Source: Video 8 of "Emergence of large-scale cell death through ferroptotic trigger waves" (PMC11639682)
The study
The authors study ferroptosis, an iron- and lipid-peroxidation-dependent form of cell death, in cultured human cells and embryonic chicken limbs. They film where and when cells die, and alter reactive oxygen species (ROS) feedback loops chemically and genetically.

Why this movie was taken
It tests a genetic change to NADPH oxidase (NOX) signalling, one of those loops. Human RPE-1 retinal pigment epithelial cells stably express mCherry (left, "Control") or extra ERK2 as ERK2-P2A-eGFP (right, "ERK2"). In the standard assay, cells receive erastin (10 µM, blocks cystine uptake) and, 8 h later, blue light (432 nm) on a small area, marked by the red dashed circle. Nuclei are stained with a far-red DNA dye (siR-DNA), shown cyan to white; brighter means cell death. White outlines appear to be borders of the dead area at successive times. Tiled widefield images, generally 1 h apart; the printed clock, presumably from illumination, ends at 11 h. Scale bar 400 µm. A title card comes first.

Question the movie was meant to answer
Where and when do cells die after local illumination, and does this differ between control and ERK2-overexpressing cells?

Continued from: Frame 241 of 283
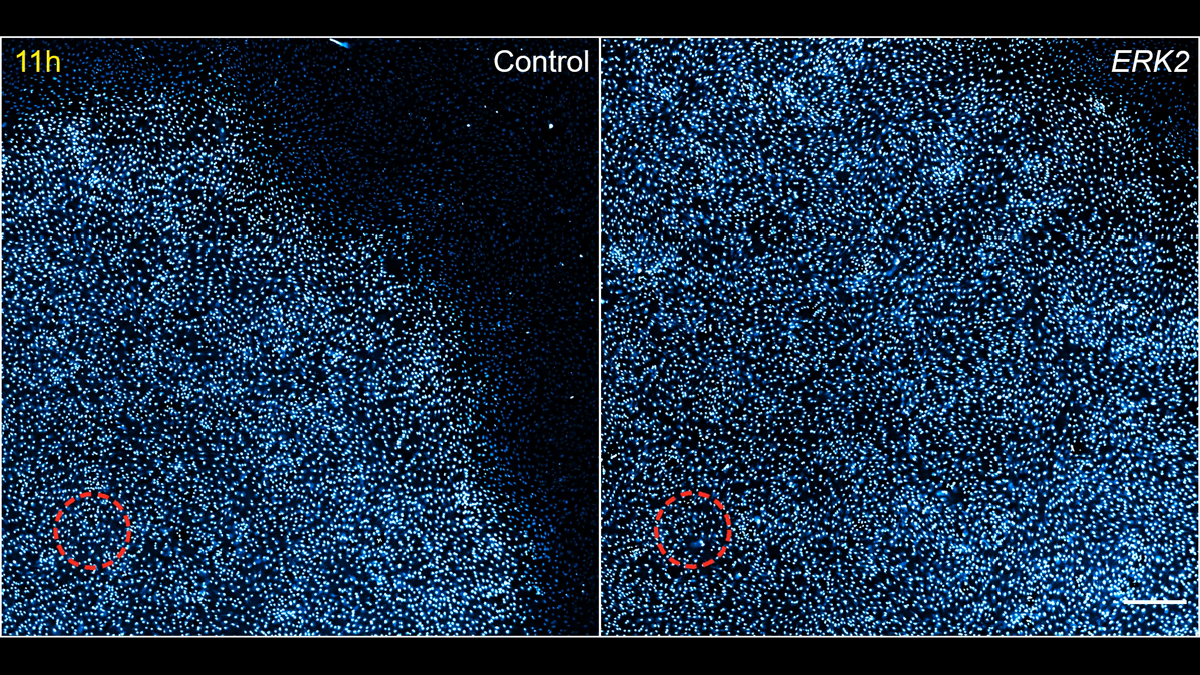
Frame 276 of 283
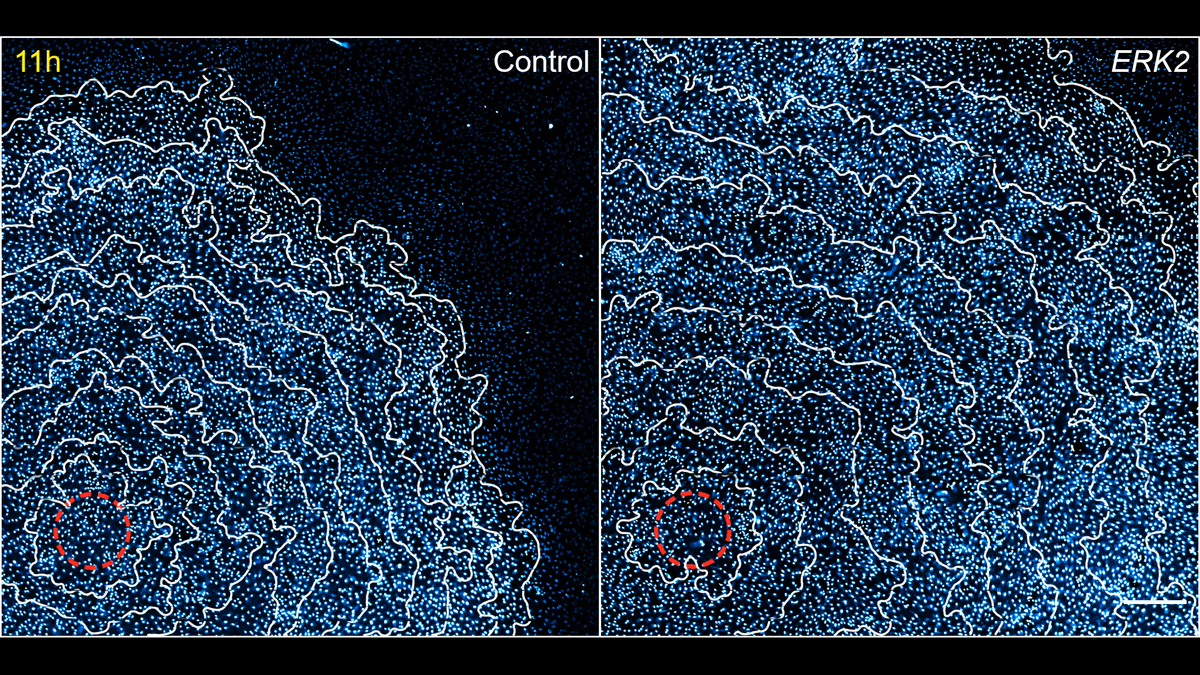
Neither RPE-1 population changed between these frames, which both show 11 h. The added outlines, apparently past borders of the dead area, gather the whole history of ferroptosis onto one image. In both sheets the borders form nested arcs around the trigger that do not crowd together with distance, even about 2.6-2.9 mm out in controls. A passively diffusing killer should give ever narrower steps, so the spacing supports a trigger wave in which newly recruited cells renew the oxidative signal.

If the outlines are hourly, typical steps are about 250-270 µm in controls and 350-380 µm in ERK2 cells, close to my earlier averages. The innermost borders are of similar size, so extra ERK2 mainly quickens relay rather than initiation, probably through NOX feedback, which is not measured here.

Each border is ragged and its spacing varies locally, but most bumps do not persist outward, so neighbours on several sides probably even out differences between cells.

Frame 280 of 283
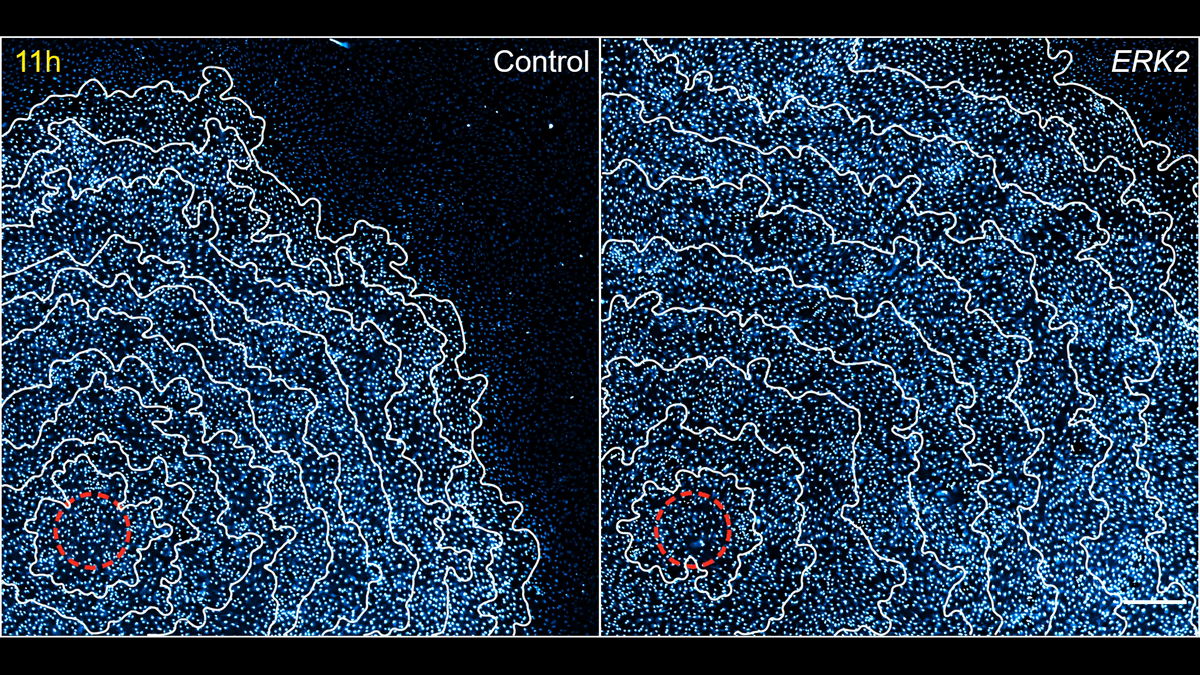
Neither RPE-1 population has changed, because both images show 11 h and only small gaps in the death borders have been filled in. The completed borders allow a simple check on ERK2's effect: if they are hourly, the first 2.6-2.7 mm from the trigger takes about ten borders in controls but only about seven in ERK2 cells. That ratio of about 1.4 comes from counting rather than from single-hour steps, and agrees with the earlier speed averages.

My typical step sizes should be read as averages, because directly above the control circle, neighbouring borders lie anywhere from roughly 100 to 400 µm apart. Close spacing is often followed by a wide step, so relay probably slows and recovers locally with cell density or glutathione reserve, although uncertainty in drawing the borders could add to this. ERK2 therefore appears to hasten cell-to-cell relay, with stronger NOX feedback the likely but unmeasured cause.

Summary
Erastin blocks cystine uptake, so RPE-1 cells lose glutathione and tolerate less iron-driven lipid peroxidation. At 0 h both sheets are almost entirely alive. Blue light then pushes a patch of cells past threshold: siR-DNA rises moderately at 1 h, and by 2 h most nuclei in and just around the patch are very bright, with similar dead zones in both populations.

Death then spreads through unlit cells as a broad arc, with faintly raised nuclei ahead of the front becoming bright about an hour later. From 2 to 11 h, control fronts average about 250 µm per hour and ERK2 fronts about 380. By 11 h death reaches roughly 2.5-2.9 mm in controls and 3.8-4.0 mm in ERK2 cells, without sustained slowing, and about 99% of nuclei behind either front are bright. This fits a trigger wave in which newly recruited cells renew an oxidative signal. Nuclei are equally dense in the two sheets, so crowding does not explain the difference. Extra ERK2 probably strengthens NOX-driven feedback and shortens each relay step, but neither ERK activity nor ROS was measured.

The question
Cells die first at and around the illuminated patch, then progressively farther out, and death travels about 1.5 times faster in ERK2-overexpressing cells. The movie answers this clearly for these two sheets. Similar dead zones at 2 h (frame 146) suggest similar initiation, within hourly resolution. The ERK2 lead appears at 3 h (about 0.1 mm, frame 161) and grows every hour, to about 0.5 mm at 6 h (frame 187), 0.8 mm at 8 h (frame 208) and 1.2 mm at 11 h (frame 241), when a broad band of control cells survives while ERK2 cells are nearly all dead. The borders (frame 280) summarise this history. Cause is only partly addressed: there is one field per line, no replicates, and no test of NOX dependence. Death fronts in three other RPE-1 movies of this study (Supplementary Videos 2-4) run at roughly 330-380 µm per hour, close to the ERK2 sheet here. Conditions may differ, but speed evidently varies between experiments by as much as the ERK2 effect, so replicated side-by-side controls matter.

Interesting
Cells in a margin a few hundred micrometres wide show partly raised siR-DNA before becoming fully bright, and the margin looks alike in both lines. This could be a committed pre-death state: in the study's Supplementary Videos 3 and 4, a band of raised lipid peroxidation or ROS travels at the edge of the wave, with the bright nuclei behind it. I am fairly sure of the sequence, less of its meaning, since dye entry, chromatin change or blurred light from bright neighbours could contribute. Imaging every few minutes with a lipid-peroxidation sensor and a membrane-impermeant dye, then adding ferrostatin-1, would show whether these cells can be rescued.

Isolated bright nuclei ahead of the control front do not start new waves, suggesting a minimum group size for ignition. Some stay bright in place from 0 to 11 h, too long for mitosis, while others last only an hour or so. Confidence is moderate, because the lasting ones may be debris or cells that died another way. Illuminating patches from one cell upward, with a death marker, would test this.

ERK2 cells beyond small cell-poor gaps, about 100 µm wide, still die. Here death could have gone around, but in the study's Supplementary Video 5 it crosses bare gaps of 35 and 118 µm and not 156 or 224 µm within 6 h, and a review describes such jumps [PMC13440254]. A short-range diffusible signal is therefore plausible; in another system spread needs direct membrane contact [PMC11947162]. Repeating the gap assay with ERK2 cells would show whether extra ERK2 lets the signal cross wider gaps, and catalase or lipophilic antioxidants could suggest the carrier.

